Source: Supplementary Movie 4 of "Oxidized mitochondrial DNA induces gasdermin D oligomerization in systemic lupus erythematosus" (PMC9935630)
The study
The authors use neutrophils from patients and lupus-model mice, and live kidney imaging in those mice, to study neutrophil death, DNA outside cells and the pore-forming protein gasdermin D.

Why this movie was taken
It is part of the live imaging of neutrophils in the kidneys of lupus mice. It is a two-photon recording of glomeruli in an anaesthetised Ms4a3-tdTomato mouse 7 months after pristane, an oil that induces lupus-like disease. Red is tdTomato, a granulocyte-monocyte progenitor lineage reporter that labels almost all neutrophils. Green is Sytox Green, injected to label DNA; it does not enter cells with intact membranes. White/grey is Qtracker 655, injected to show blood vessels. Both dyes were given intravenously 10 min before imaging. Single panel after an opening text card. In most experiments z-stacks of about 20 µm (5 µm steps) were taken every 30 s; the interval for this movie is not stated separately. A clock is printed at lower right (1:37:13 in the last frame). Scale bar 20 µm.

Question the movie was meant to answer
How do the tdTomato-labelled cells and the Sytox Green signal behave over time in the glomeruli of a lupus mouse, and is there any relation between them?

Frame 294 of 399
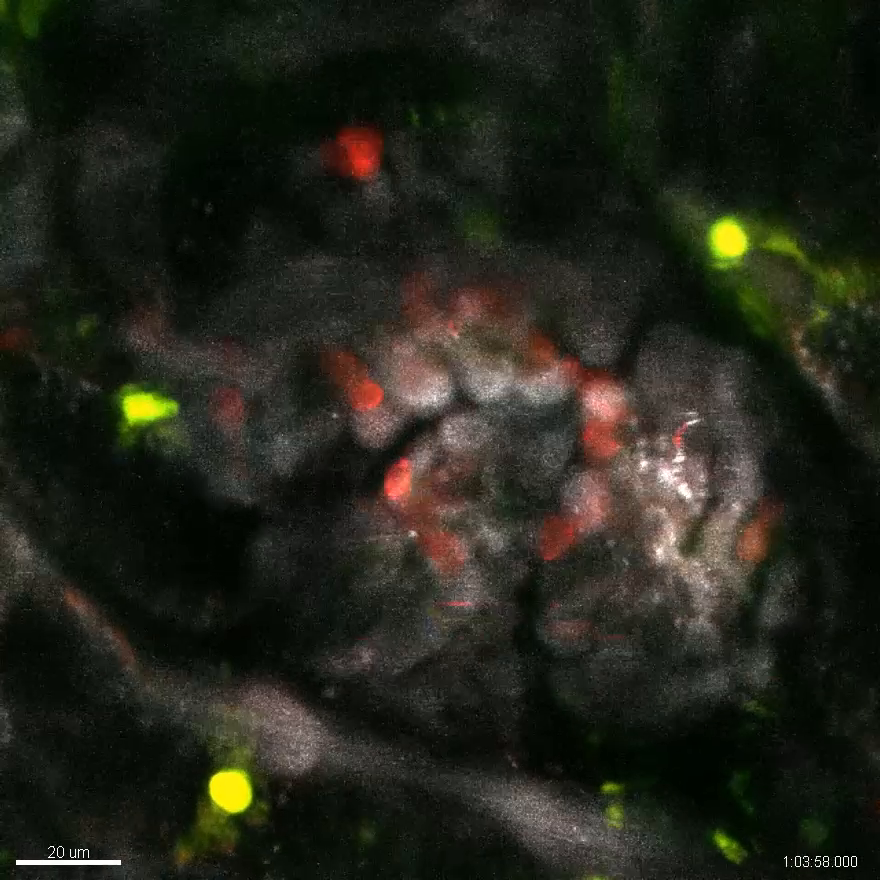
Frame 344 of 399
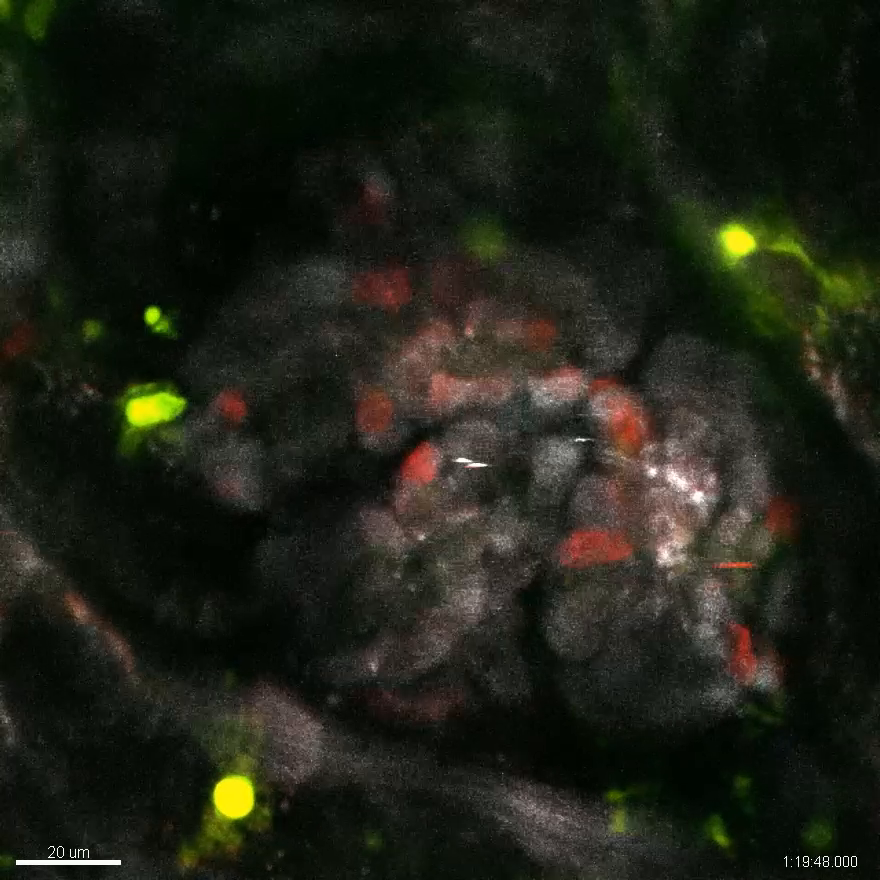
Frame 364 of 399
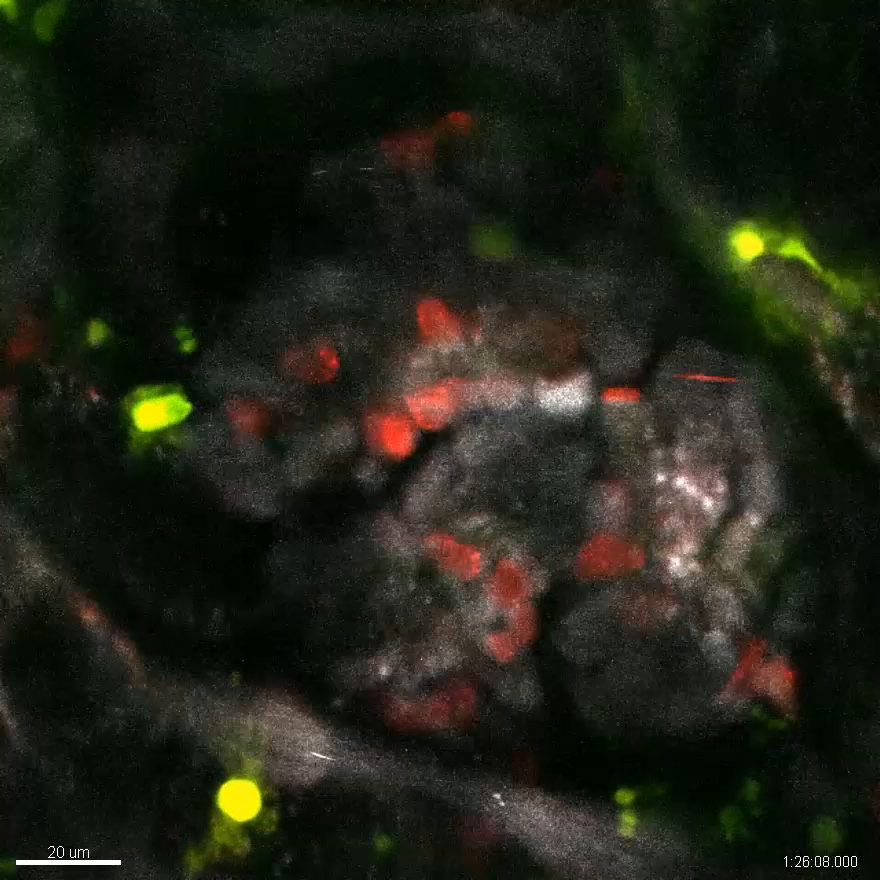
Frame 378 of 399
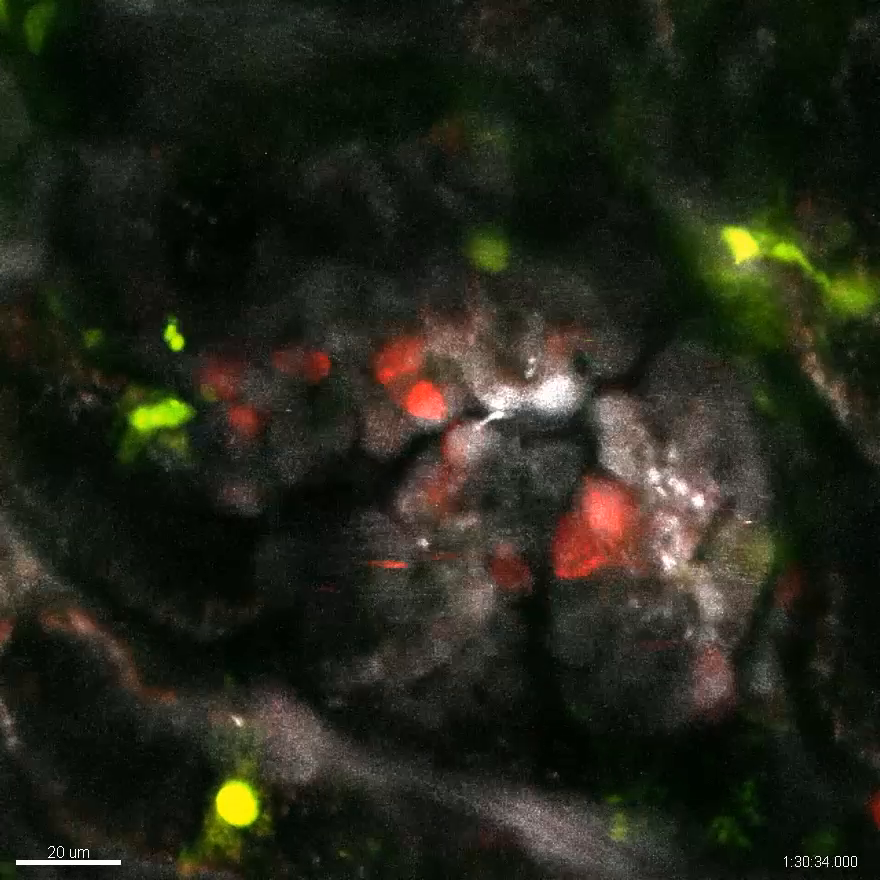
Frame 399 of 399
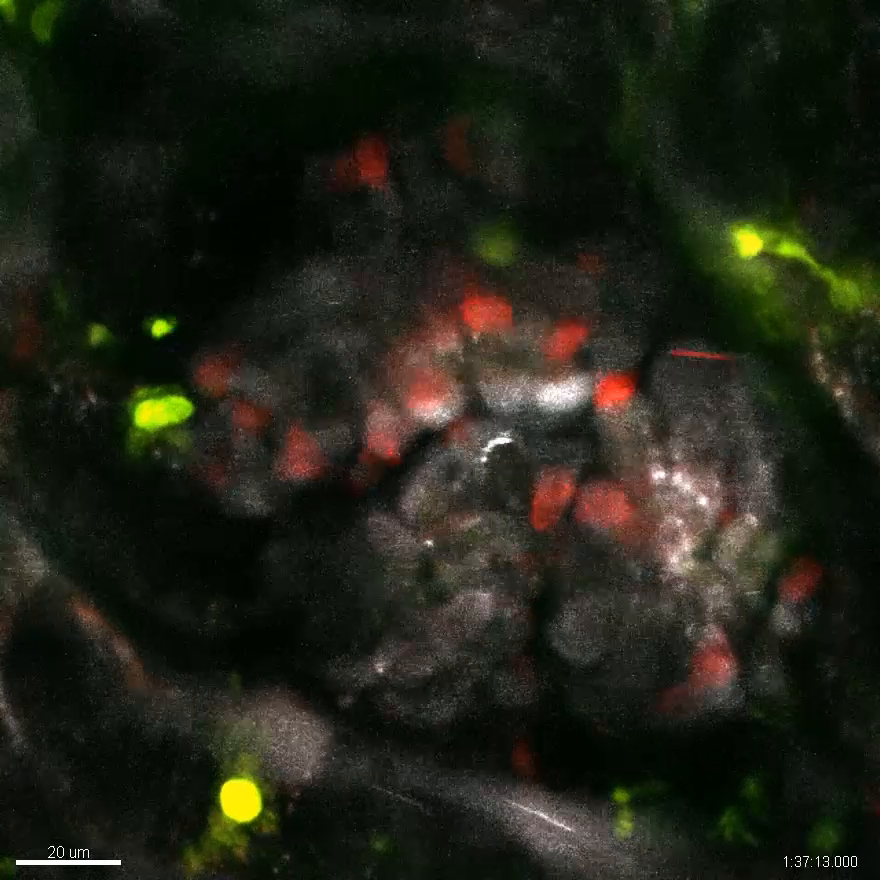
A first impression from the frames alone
A Sytox body appears at a site where tdTomato cells had been repeatedly held. Seen: sampled frames show reshaping tdTomato cells at this edge from 1:15:22 to 1:26:08. A compact Sytox body about 4 µm across appears at 1:33:25, 19 s after tdTomato lay there, and lasts about 2 min. tdTomato is there again at the end. Inference: this is the strongest intraglomerular candidate for a retained cell's death, but it could also be a DNA-bearing fragment caught at an adhesive site or by resident neutrophils. No mesh forms.

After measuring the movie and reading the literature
Brief DNA-stained body beside persisting red signal
In one lupus mouse glomerulus, a 3–4 µm DNA-stained body sat for about two minutes at a spot where red labelled-cell signal was seen before, beside and after it; a brief lodging of a DNA body is the likeliest reading, but death of a second red cell seen there 19 seconds earlier is not excluded.

First, what could not be tested: the film is a projection with 19 s gaps, so depth, cell identity and how the body arrived are inferred.

Neutrophils pause for minutes in glomerular capillaries, so a DNA-stained body at such a place could mark a death there. The body is real; death of the long-held cell is not supported.

It is absent in frame 386, half-bright in 387 (1:33:25), steady to 393 and gone in 394. It is 3.0–3.9 µm wide, drift is below 0.3 µm, and it is far greener than red cells there. No mesh forms.

The history needs correcting. The reshaping cells of 1:15–1:26 lay some 7–11 µm to the right. The body's own spot held almost no red from 346 to 377; a dim red signal settled at 378, and a much brighter cell appeared in 386 alone. In 6 of 6 full-brightness frames red stays on the right flank but not at the mirror position, so it is not a halo; it is weaker than before and recovers once the body goes. One retained cell outlasting the visit is the simplest reading.

The exit in one step, with neighbours steady, suggests transport. The same tuft shows two moving Sytox streaks and two briefer bodies. In Movie 3, one of three other movies opened, a Sytox body leaves a tdTomato cell, rests beside it and vanishes. I put a lodged and released DNA body at 55%.

Lysis of the bright 386 cell is the main rival, at 30%. Its red falls as Sytox climbs over three frames. I had blamed a depth shift; red elsewhere in the frame does not change, so that defence fails. What remains against lysis is a bright red cell 8 µm up the lobe in 388, which may be the same cell moved. Also unfavourable to an unrelated passer-by, 3 of 3 dwelling bodies follow unusually strong red at the same spot within 38 s, a rank few other tuft positions reach at those times. That test came after the fact, on three events in one mouse, and local shared traffic is untested.

The paper describes punctate and mesh-like release; its stills from this movie stop at 1:16:19. DNA fragments in vessels are known from septic mice, and minute-scale glomerular retention is known. This is one more case of a known kind. Counts of Sytox-positive cells might include passing bodies, but this was not tested.

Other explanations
1. The bright one-frame cell of 386, not the long-held one, lysed in place; about 30%. For: red drops 61 to 15 as Sytox appears, and the ramp over 387–389. I first dismissed the red drop as a depth shift because a cell at (614,554) also fades in 385–387; the frame-wide check does not support that: red area away from the site is 21,302 px in 386 and 21,877 in 387, and three persistent Sytox bodies are steady. Against: in 388 a bright red cell lies about 8 µm up the lobe at (711,609), so the 386 cell may have moved; 7 of 7 frames show a compact body with no spreading.
2. The retained cell shed or briefly held the fragment; about 10%. For: it abuts the cell, and Movie 3 shows shedding (1 case). Against: no green on that cell before 387, no neck.
3. Bleed-through, saturation or compression; about 3%. Against: G–B reaches 194 while the 386 red cell gives about 30 in the same search; green core not saturated; seven frames in place.
4. The long-held cell itself died; about 2%. Against: red persists beside the body and returns. This still assumes one cell throughout.

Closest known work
Nearest: PMC9935630 (source, opened): punctate Sytox release from a tdTomato cell in Movie 3 and mesh-like release in this movie. Left as new: one body at 1:33–1:35 that stays about 2 min and leaves whole, with red signal persisting beside it, and two briefer bodies.
PMC4221155 (opened): septic mice; circulating cell-free DNA fragments, spot-like DNA anchored to leukocytes, entrapment suggested in lung capillaries. Same: compact DNA bodies moving or lodging near leukocytes. Differs: sepsis; cecum, liver, lung; no lupus glomerulus.
PMC10909409 (opened): glomerular neutrophils dwell ~3.5 min at rest, longer in acute glomerulonephritis. Differs: no DNA dye.
PMC4389265 (opened): long-lived Sytox DNA lining liver sinusoids, NETs anchored by VWF; Sytox also entered Kupffer cells and hepatocytes, so Sytox alone is not NET.
PMC9190083 (listing only, not opened): two-photon NET formation in brain.

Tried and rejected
Drift, duplicate frames, saturation and bleed-through do not explain the body. A general depth shift at 387, which I first used against lysis, is not supported by the frame-wide check. Halo as the source of the red rim: rejected by the mirror position. An olive patch at (765,575) near an earlier orange cell, a possible in-place conversion: green 35–63, no abrupt rise, dropped. Body colour (red/green 0.70–0.91) overlaps other bodies' (0.66–0.76 and 0.92–1.04) and it overlies red, so whether it carries tdTomato cannot be told. A whole-frame scan was swamped by jitter and replaced by a tuft-only scan. The detector found Movie 3's body and nothing in Movies 5 and 6.

